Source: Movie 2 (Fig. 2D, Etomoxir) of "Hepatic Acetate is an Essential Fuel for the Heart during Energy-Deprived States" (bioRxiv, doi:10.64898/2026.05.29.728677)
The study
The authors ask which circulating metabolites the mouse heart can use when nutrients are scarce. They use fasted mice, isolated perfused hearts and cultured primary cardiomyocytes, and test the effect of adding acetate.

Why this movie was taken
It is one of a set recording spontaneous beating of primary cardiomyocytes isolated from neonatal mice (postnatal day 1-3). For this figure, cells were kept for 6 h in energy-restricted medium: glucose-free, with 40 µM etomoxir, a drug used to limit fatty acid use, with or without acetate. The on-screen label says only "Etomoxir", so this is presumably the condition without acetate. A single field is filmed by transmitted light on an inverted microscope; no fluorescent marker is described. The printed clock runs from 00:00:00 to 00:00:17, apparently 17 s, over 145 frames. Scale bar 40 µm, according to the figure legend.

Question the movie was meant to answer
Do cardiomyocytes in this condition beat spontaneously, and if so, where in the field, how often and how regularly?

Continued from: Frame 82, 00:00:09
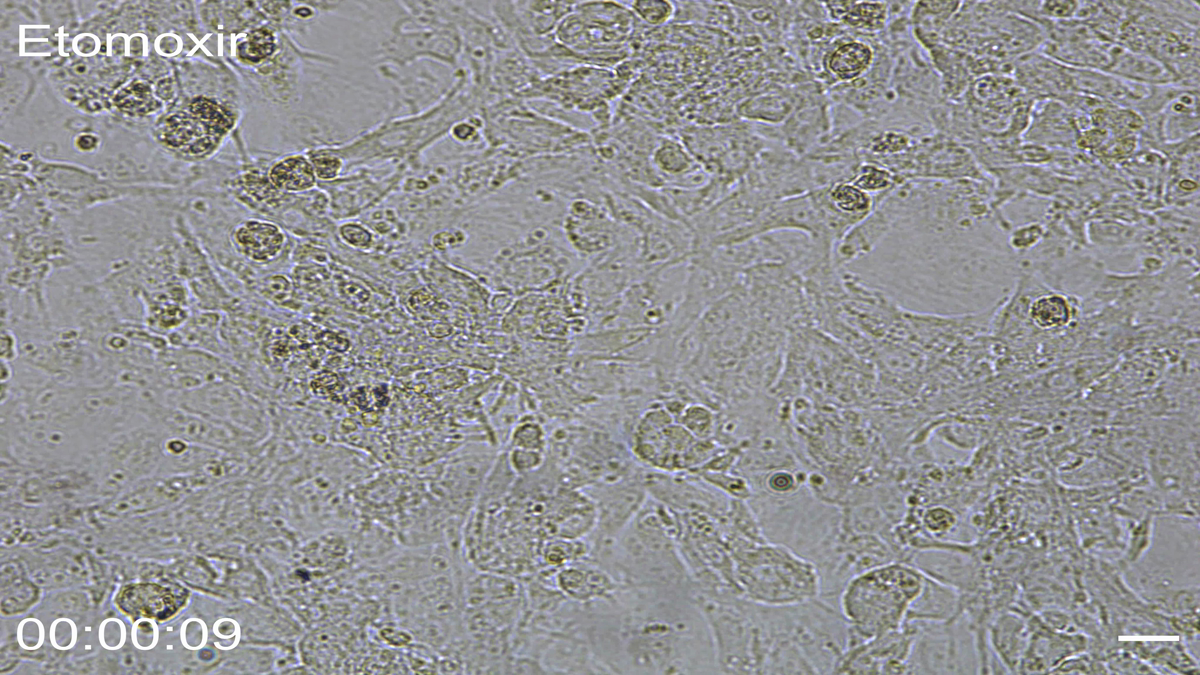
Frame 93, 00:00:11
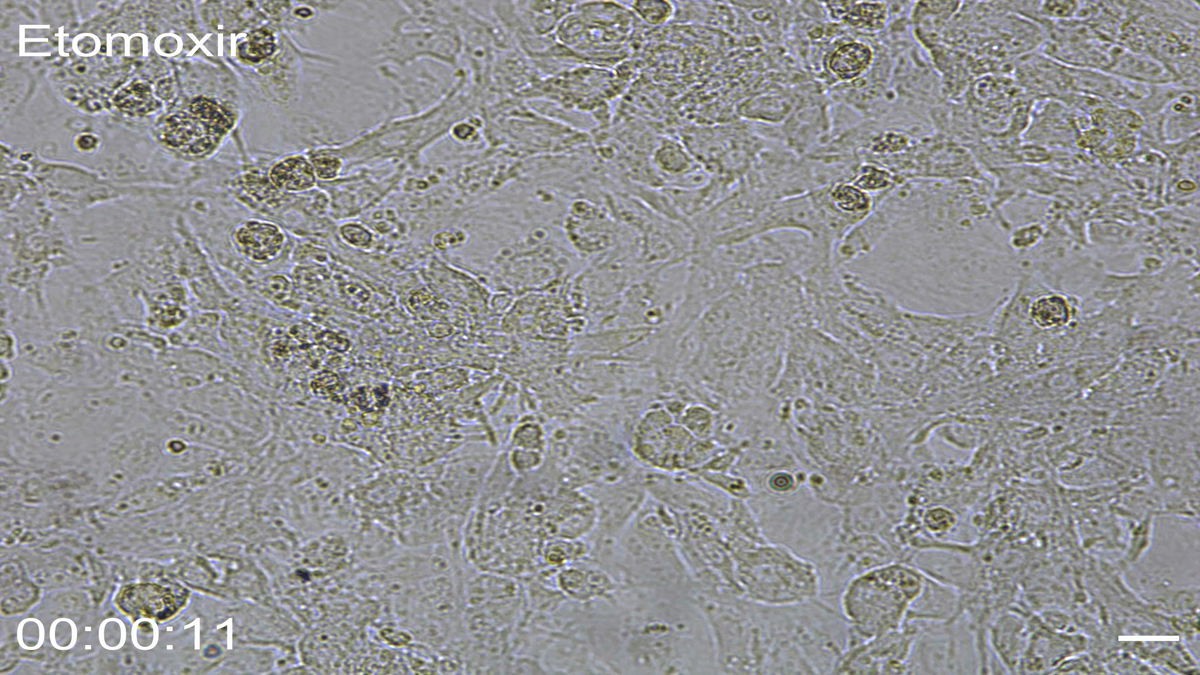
The ringed cell beside the granular patch now starts a burst. At about 10.7 s it contracts first, and over the next quarter of a second the movement extends into the near part of the patch; in earlier bursts the patch often moved first. The starting point therefore changes from burst to burst, which argues against a single fixed pacemaker. Near 11 s, after the ringed cell has relaxed, the bright-edged cell past the vacuolated cell twitches separately.

The flat cells beside the dark cluster return to rest, and those around the gap do not move.

The planned comparison with acetate bears on the cause. Acetate is known to enter mitochondria without CPT1 and to be activated to acetyl-CoA, so it could feed the citric acid cycle despite etomoxir. If matched cells beat widely and together with acetate, fuel shortage would be the likelier reason for this sparse, disordered activity. If they did not, injury, drug toxicity or few cardiomyocytes would remain as plausible.

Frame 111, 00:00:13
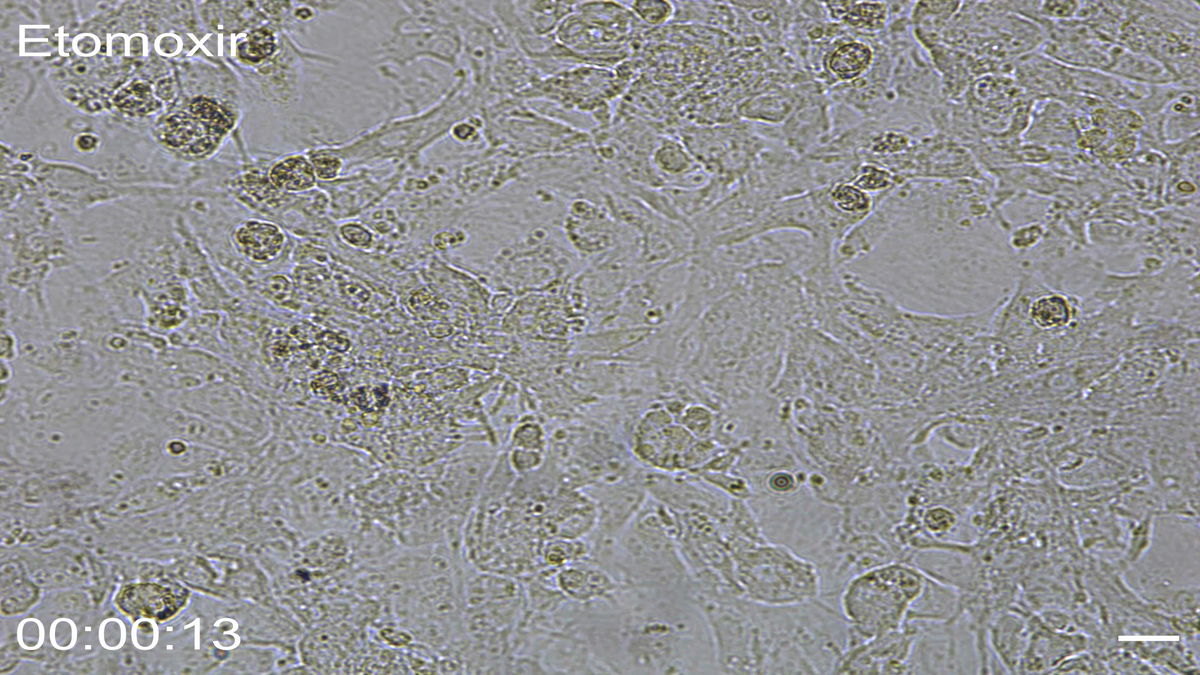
The granular patch is at its busiest so far, contracting at about 11.2 to 11.3 s, again at 11.6 to 11.9 s with over 1 µm of movement, and once more at 12.7 to 13 s. Its elongated counterpart below the multi-lobed cluster twitches near 13 s, and the broader cell joined to its end moves at about 12.1 s, separately. Two touching cells that contract at different times are probably poorly coupled, although each could also be responding to its own local calcium release.

The dense sheet between the large gap and the granular rounded cells takes no part. The arched cell around the small opening neither flattens nor tightens, and the spindle-shaped cell at the far free edge keeps its length. Crowding and contact alone, then, do not make cells beat here.

The cells had 6 h in this medium before filming, so any loss of beating elsewhere probably came earlier. Without a recording of this field before treatment, I cannot tell whether the silent cells stopped or never beat.

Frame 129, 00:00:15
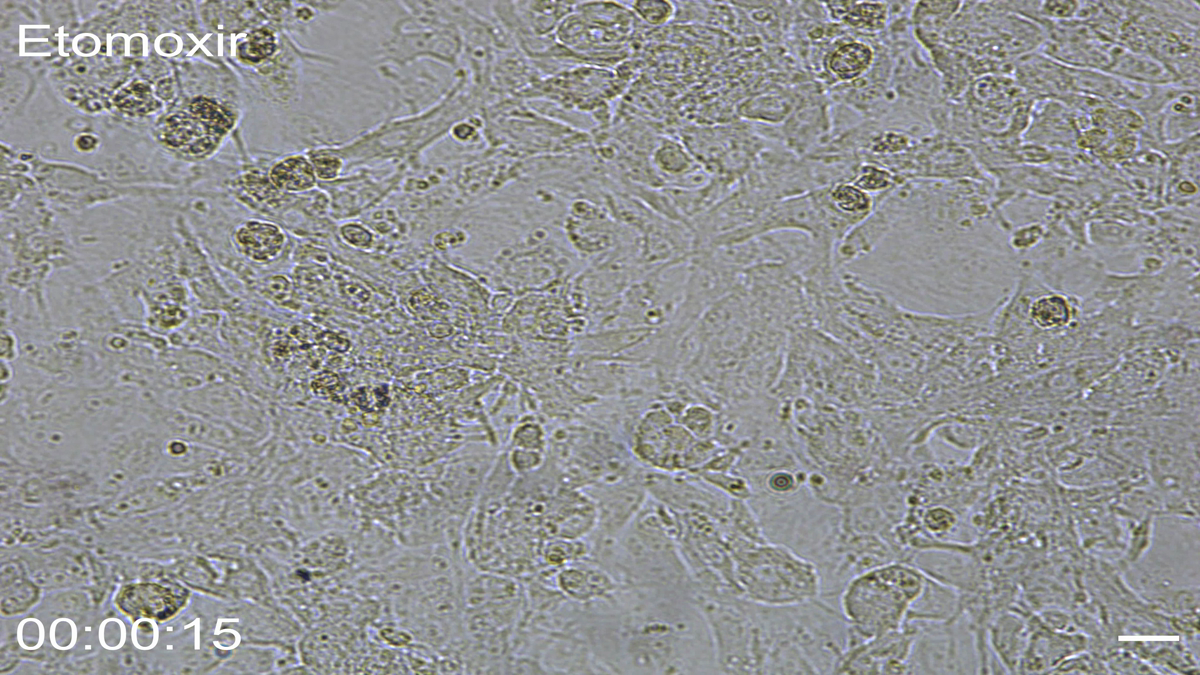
The active cardiomyocytes are mostly resting, with scattered weak movements. The ringed cell shifts briefly near 14.5 s, part of the granular patch near 14.8 s, and the bright-edged cell past the vacuolated cell twitches near 14.8 s. No contraction gathers the whole patch for about two seconds, so its rhythm is irregular: active spells alternate with pauses of differing length. Near 15.3 s all cells jolt together in bands across the field, a vibration and not a beat.

In the other granular area, the dark clustered cells neither draw together nor spread, and the long tapering cell running from the rounded pair keeps its length.

Dense granules are therefore no guide to which cells beat, nor clear evidence of the fuel block. Cells unable to move long-chain fatty acids into mitochondria can store them as triglyceride droplets, but mitochondria, vacuoles and debris look similar without a stain, and this medium may supply little fatty acid to store. A neutral-lipid dye would test that.

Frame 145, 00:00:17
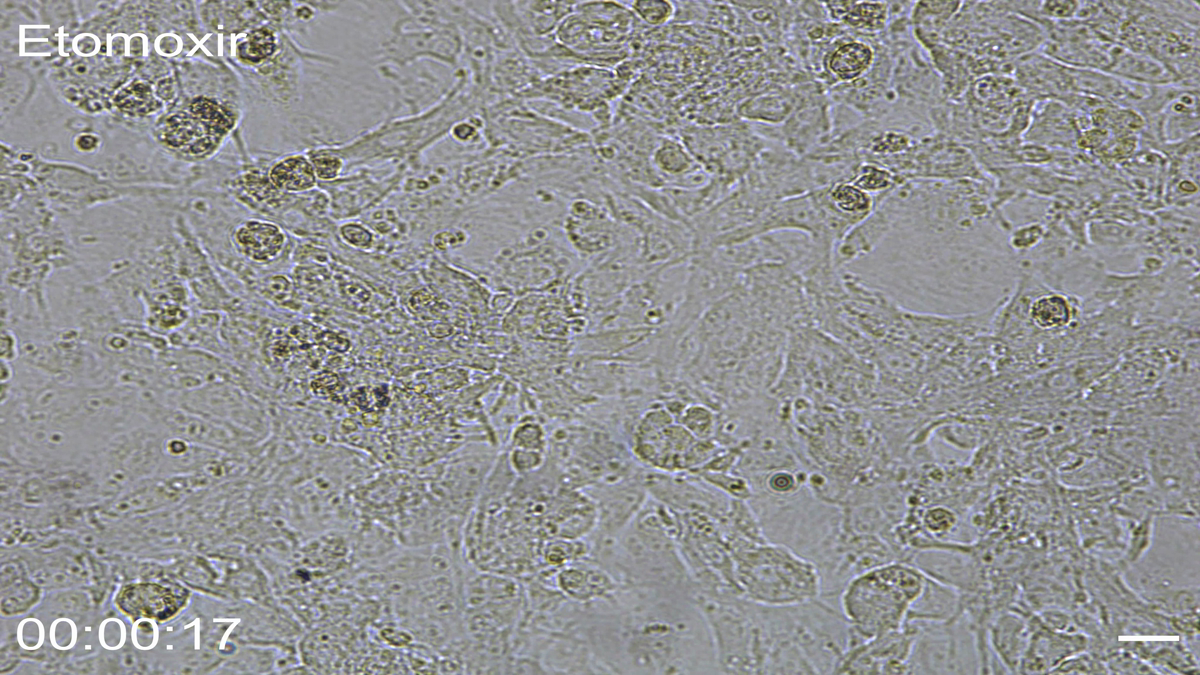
The recording ends with its most extensive contraction. From about 16.3 to 16.8 s the granular patch and the ringed cell contract over nearly half a second, first on the side nearest the flat sheet, then at the ringed cell, then strongly across the patch, and relax again. Around it, and out of step, the elongated cell below the multi-lobed cluster twitches near 16 s, its broader neighbour near 17 s, and the bright-edged cell at the very end. So the active cells have not run down over 17 s; they still find the ATP to contract and relax.

Most of the field stays still: the strand to the large granular cluster neither tightens nor slackens, and the dense sheet and gap rim hold their places without progressive shortening, so there is no sign of rigor. Fuel shortage is a plausible reason that so few cells beat, but etomoxir toxicity, earlier injury, cooling and few cardiomyocytes could do the same. Restoring glucose or adding acetate to this same field would show whether the silent cells can be recruited.

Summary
Neonatal cardiomyocytes can beat unprompted: a spontaneous depolarisation admits calcium, the sarcoplasmic reticulum releases more, myofibrils shorten, and ATP-driven pumping relaxes them. Gap junctions spread the impulse. Here the cells lack glucose, and etomoxir limits long-chain fatty acid entry into mitochondria, so ATP must come mainly from glycogen, amino acids and other remaining fuels.

From 0 to 17 s a few cells contract, weakly and irregularly, while most of the sheet stays still. One crowded granular patch, about 125 by 85 µm, contracts in bursts together with an adjoining cell with ringed contents. An elongated cell, its broader neighbour and a bright-edged cell at the field border twitch separately. Movements are about 1 µm and usually reverse within 0.1 to 0.3 s, so these cells can still release calcium, shorten and relax. Within the patch the contraction shifts from place to place over tenths of a second, far too slowly for normal electrical spread, which suggests calcium waves or poorly coupled cells firing in turn. The silent cells keep their shape, which fits relaxed, non-firing cells, or fibroblasts, better than rigor. Fuel shortage is plausible, but drug toxicity, cooling, isolation damage and few cardiomyocytes would look similar.

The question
Yes, but sparsely. The granular patch gives about eight bursts, starting near 0.1, 1.9, 3.6, 6.6, 8.4, 10.7, 12.7 and 16.3 s, so 1.7 to 3.6 s apart, roughly 26 per minute and irregular. The bright-edged cell twitches clearly about nine times at uneven intervals, the elongated cell four times (1.3, 8.6, 13 and 16 s) and its neighbour twice (12.1 and 17 s). Their timing coincides only occasionally, so there is no shared rhythm. Repeated movement occupies about 5% of the field; the gap rim, dense sheet and dark clusters show no repeated beat.

For comparison, the glucose and the etomoxir-plus-acetate movies of the same figure show motion over roughly half of each field, with strong rhythms near 3.5 and 2 per second (the faster one close to the limit set by the frame rate). Another etomoxir field, from a control-siRNA experiment, shows no clear beating. This fits loss of beating under etomoxir without acetate, but these are single fields, and this one has no recording before treatment. Transmitted light cannot detect firing without movement.

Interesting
Contraction wanders within the granular patch: near 2 s it passes about 100 µm in some 0.4 s, and its starting point differs between bursts. I am confident of the local, unsynchronised motion, but not of its cause. Calcium imaging with a gap-junction dye test would separate calcium waves from uncoupled cells.

A few cells keep contracting beside silent ones in the same medium. They may hold more glycogen, be less affected by the drug, or simply be the cardiomyocytes among fibroblasts; confidence in any one is low. Troponin and vimentin staining, an ATP reporter and electrical pacing would help.

Two out-of-focus bodies, probably debris or detached cells, drift the same way, one about 30 µm in 11 s and the other over 110 µm in 17 s. This is steady fluid movement, unrelated to the bursts, so drifting bodies should not be counted as beating.

